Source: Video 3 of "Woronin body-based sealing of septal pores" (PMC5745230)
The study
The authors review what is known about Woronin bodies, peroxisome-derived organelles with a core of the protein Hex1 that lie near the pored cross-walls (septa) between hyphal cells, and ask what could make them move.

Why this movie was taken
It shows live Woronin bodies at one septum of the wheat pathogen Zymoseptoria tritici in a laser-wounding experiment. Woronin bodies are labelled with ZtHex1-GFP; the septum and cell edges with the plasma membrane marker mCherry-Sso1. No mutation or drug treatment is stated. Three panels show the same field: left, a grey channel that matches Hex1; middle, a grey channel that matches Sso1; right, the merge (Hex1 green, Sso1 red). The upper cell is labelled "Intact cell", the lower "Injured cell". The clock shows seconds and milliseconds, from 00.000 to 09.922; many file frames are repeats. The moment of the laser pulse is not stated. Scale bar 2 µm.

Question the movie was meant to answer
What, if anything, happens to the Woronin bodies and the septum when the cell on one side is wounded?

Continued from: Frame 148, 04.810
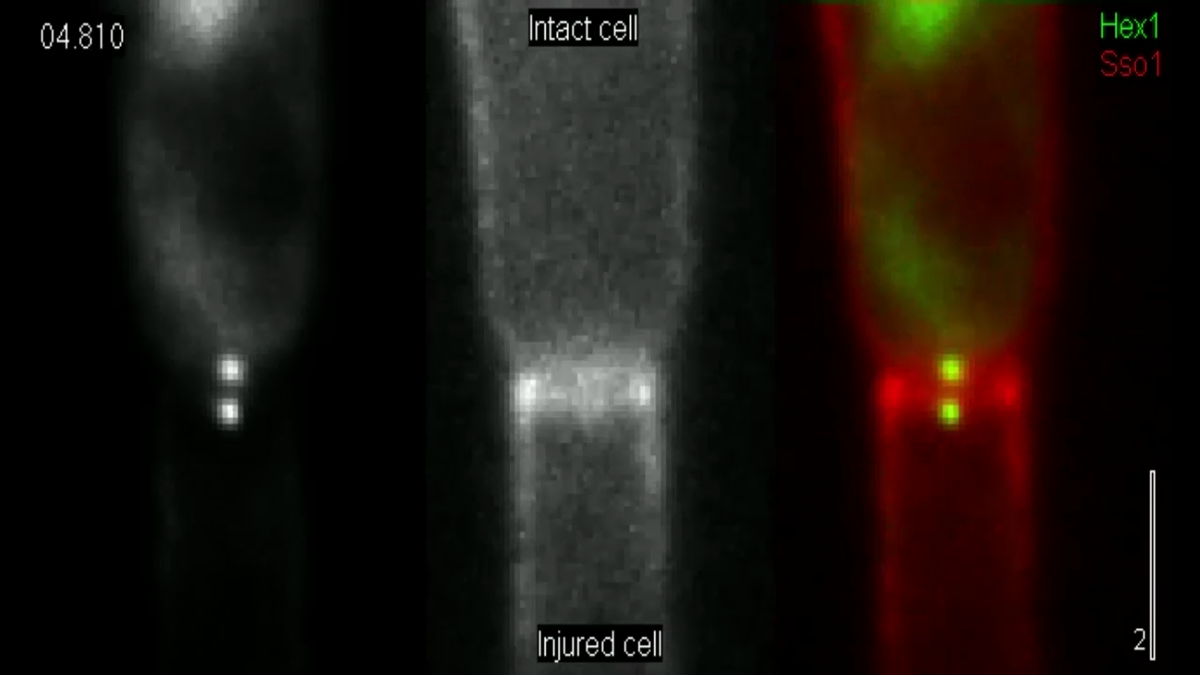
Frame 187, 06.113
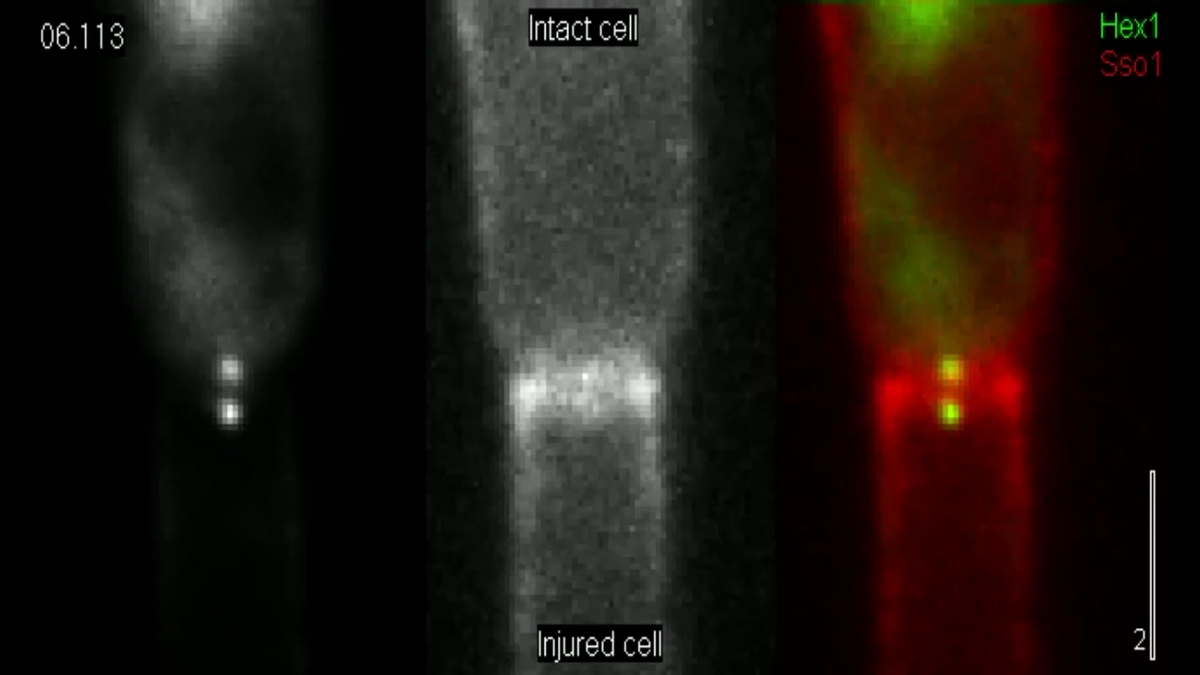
The barrier holds, and the intact cell's interior now changes more than the junction does. The diffuse Hex1-rich patch beside the dark, probably vacuolar region brightens a little and shifts roughly 0.1 µm toward the cell's midline over about a second, with little net movement toward the septum. It does not narrow into a stream at the pore, and the injured cell beyond stays almost free of Hex1, so ordinary cytoplasmic or organelle movement explains this better than renewed leakage. A very slow leak cannot be excluded, but the intact cell's unchanged width and rounded end argue against a substantial one.

Both Woronin bodies come fully into line and stay about 0.44 µm apart, without repeating the earlier sideways drift, which fits firm tethering or lodging. The intact-side body's late dimming is within its earlier flicker. The Sso1-marked septum keeps its position and bows no farther, so it continues to withstand the inferred pressure difference; its grainier signal is probably bleaching.

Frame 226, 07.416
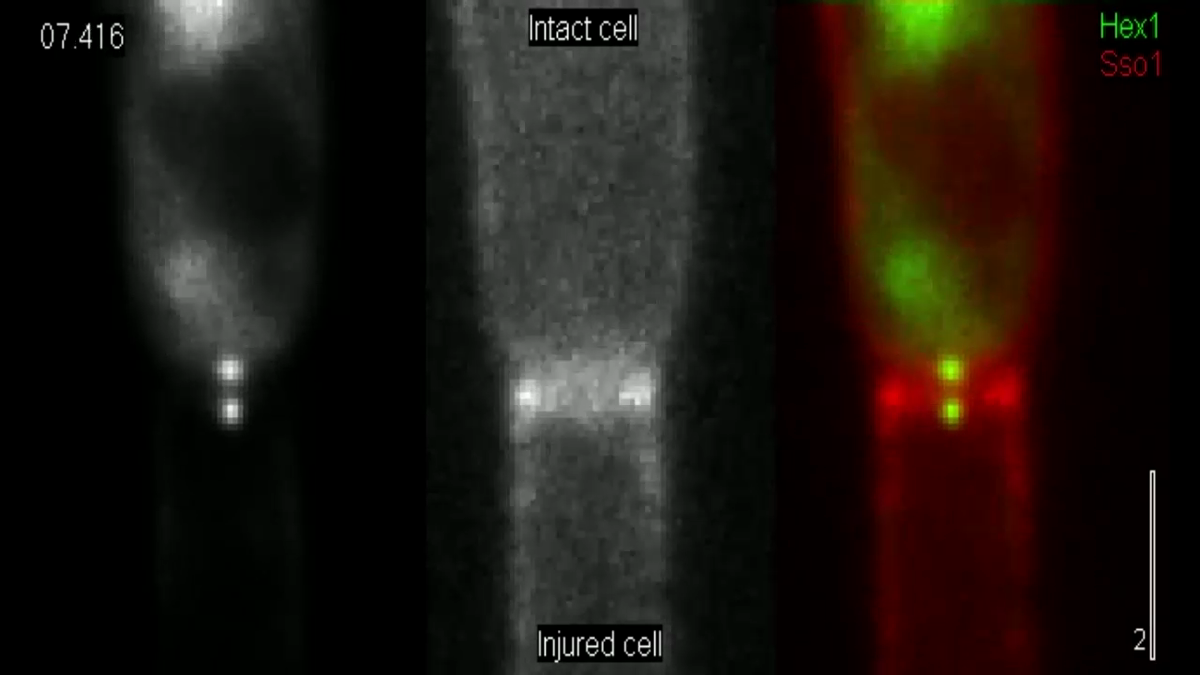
The seal still holds, and the changes are confined to the intact cell's interior. Its Hex1-rich patch, mostly after about 6.7 s, brightens by nearly half relative to the Woronin bodies and draws together into a compact mass beside the dark, probably vacuolar region. Hex1 deeper in the cell brightens too, and the dark region's outline becomes clearer. Cytoplasm or Hex1-containing organelles moving into focus around a shifting vacuole would explain this; new Hex1 synthesis would be too slow. Since the patch keeps its distance from the septum rather than streaming to the pore, and the injured cell stays almost free of Hex1, this strengthens the case against renewed leakage.

Both Woronin bodies stay in line, about 0.44 µm apart, as expected if they are firmly tethered or lodged. The intact cell keeps its width and rounded end, and the septum bows no farther. Sso1 dims more across the mid-septum than at its rims, probably through bleaching or focus change rather than membrane loss. Which body blocks the pore remains unresolved.

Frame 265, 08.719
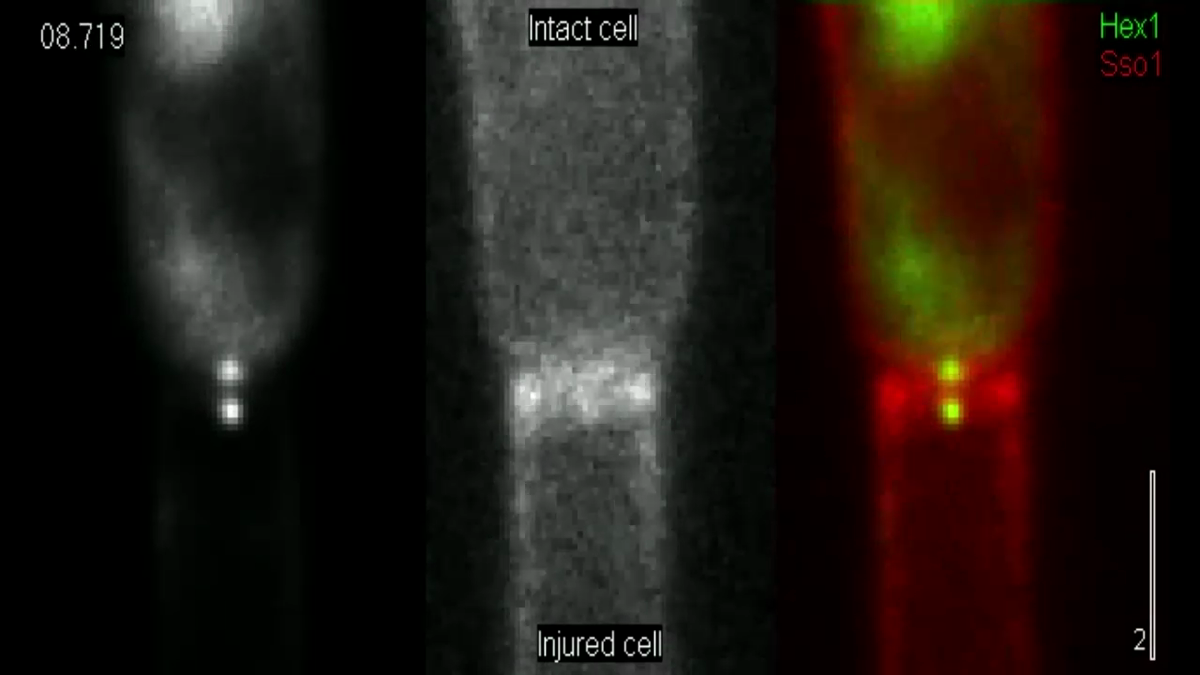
The seal still holds about seven seconds after the collapse, while the intact cell's contents keep rearranging behind it. The compact Hex1-rich mass holds until about 8.0 s, then fades by roughly a fifth relative to the Woronin bodies, and the edge of the dark, probably vacuolar region beside it becomes less distinct. Cytoplasm or Hex1-containing organelles moving out of focus around a shifting vacuole would explain both, partly reversing the earlier brightening. Loss through the pore fits less well: no stream reaches the septum, the injured cell gains no Hex1, and the intact cell keeps its width and rounded end.

Both Woronin bodies stay in line, about 0.43 µm apart, still as expected for firm tethering or lodging. The septum holds its position and bows no farther. Its mid-septal Sso1 stays fainter relative to the rims than soon after wounding, flickering without a lasting recovery, so bleaching or focus change remains the likely cause. These frames still cannot show which body blocks the pore.

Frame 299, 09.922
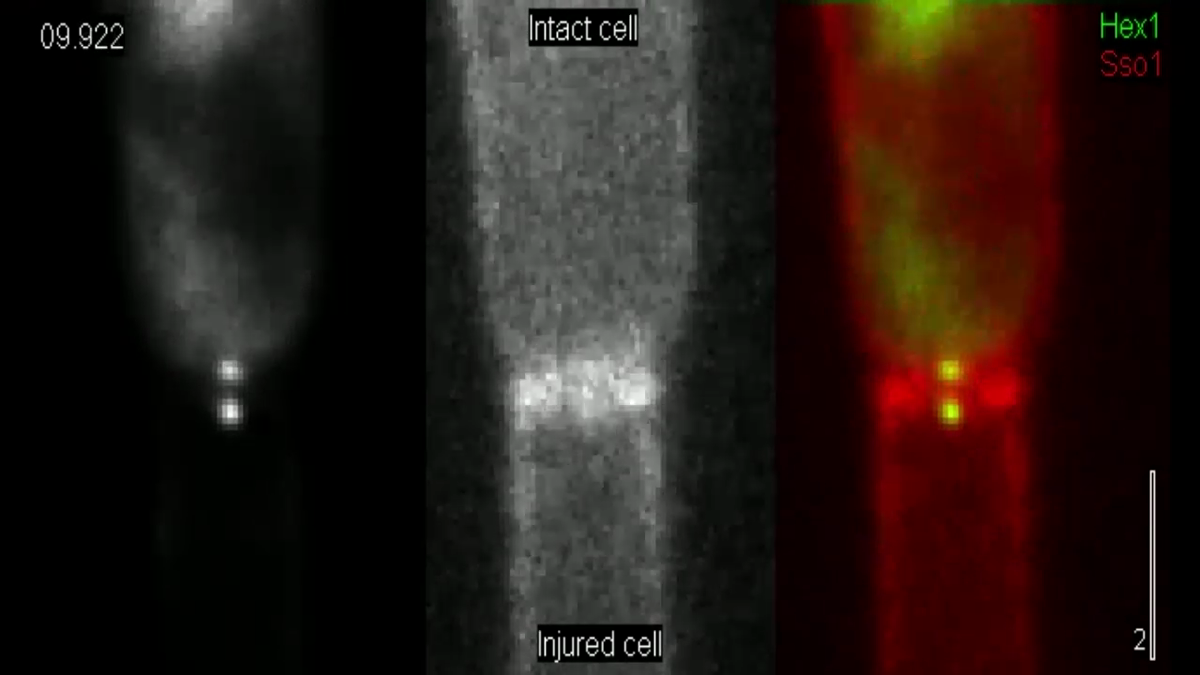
The junction ends the movie sealed and stable, with the intact cell holding its contents more than eight seconds after its neighbour collapsed. Its diffuse Hex1 and the bright mass deeper inside fade a little, while the intact-side Woronin body only flickers. This probably reflects focus change or bleaching, since the injured cell gains no Hex1 and the intact cell keeps its width and rounded end.

Both Woronin bodies remain in line, about 0.45 µm apart, and the Sso1-marked septum neither bows farther nor springs back. The lasting displacement fits sustained one-sided pressure and a slack injured cell.

Overall, wounding moved the septum and both bodies together and left the bodies about 0.1 µm farther apart, the intact-side one within the septal membrane signal and the injured-side one toward its outer part. Sealing is inferred from the intact cell's shape. In other laser-wounded *Z. tritici* septa, bodies from the intact cell usually plug the pore while those opposite stay put or move slightly away (PMC5656841). This junction looks alike, so an intact-side plug set during the collapse is the likeliest reading. A pore plugged beforehand cannot be excluded, but the widely paired spots before wounding make it less likely.

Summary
Neighbouring cells of a *Zymoseptoria tritici* hypha meet at a septum whose central pore lets cytoplasm pass. A cell that bursts could therefore drain its neighbour unless the pore is blocked, a job Woronin bodies are known to do. At 00.000 two Hex1 spots flank mid-septum, one in each cell; each is probably a cluster of Woronin bodies, since electron microscopy finds three to four per side (PMC5656841). The injured cell was probably hit by the laser near 01.102, when its interior glowed in both channels. Between 01.403 and 01.603 it lost turgor and shrank abruptly. By 02.204 it was about a fifth narrower at the septum and about 30% narrower deeper in. The septum lay about 0.65 µm from its starting place, shifted toward the injured cell, and both spots travelled with it. The injured cell lost almost all its diffuse Hex1 by 03.507. The intact cell kept its width, rounded end and Hex1-labelled contents until 09.922, so flow through the pore was probably blocked or tightly restricted.

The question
The movie answers this partly. Wounding displaces the septum and its Woronin bodies together within about 0.2 s (01.403 to 01.603). In the same step the two spots move apart, from about 0.33 to 0.43 µm: the intact-side spot ends deeper within the Sso1 band, the injured-side spot near its far edge. Both then stay at the cross-wall to the end. The intact cell's retained shape and contents (02.204, 06.113, 09.922) support a working seal. How it forms is not resolved. In other laser-wounded *Z. tritici* septa, bodies from the intact cell usually plug the pore while those in the ruptured cell stay or move slightly away; septa closed before wounding show a single central spot and are few (PMC5656841). The pattern here fits an intact-side plug set during the collapse, but band broadening could mimic it. The movie has no flow measurement before wounding and no strain lacking Hex1.

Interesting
1. The injured-side body resists the outflow that empties its cell, and seems to stretch its hold: the spots separate to 0.47 µm at the height of the outflow (01.8 s) and close to 0.42 µm by 02.104. An elastic tether would do this. I am fairly sure it is held, less sure that the hold is elastic, since the septum may flex. Pulling it with optical tweezers, or wounding a mutant lacking a candidate tether such as Lah, would test this.

2. The septum's Sso1 band broadens lastingly from about 0.45 to 0.6 µm and becomes patchy, while the bodies separate. The plate may bow, as wounded septa do elsewhere in this species (PMC5656841), or buckle when its rim narrows, or its membranes may part from the wall. Confidence is low, since tilt could contribute. Fast three-dimensional imaging with a wall dye, or electron microscopy after wounding, would distinguish these.

3. The injured cell's diffuse Hex1 vanishes, but Sso1 still outlines it. Soluble contents probably escape through a local breach while most plasma membrane stays. A faint extra Hex1 spot also creeps away from the septum from about 02.1 to 02.7 s, perhaps a single Woronin body shed into the outflow. I am moderately sure of the leak, unsure of the spot. Cytosolic and vacuolar markers plus an impermeant dye would show what leaves and where.

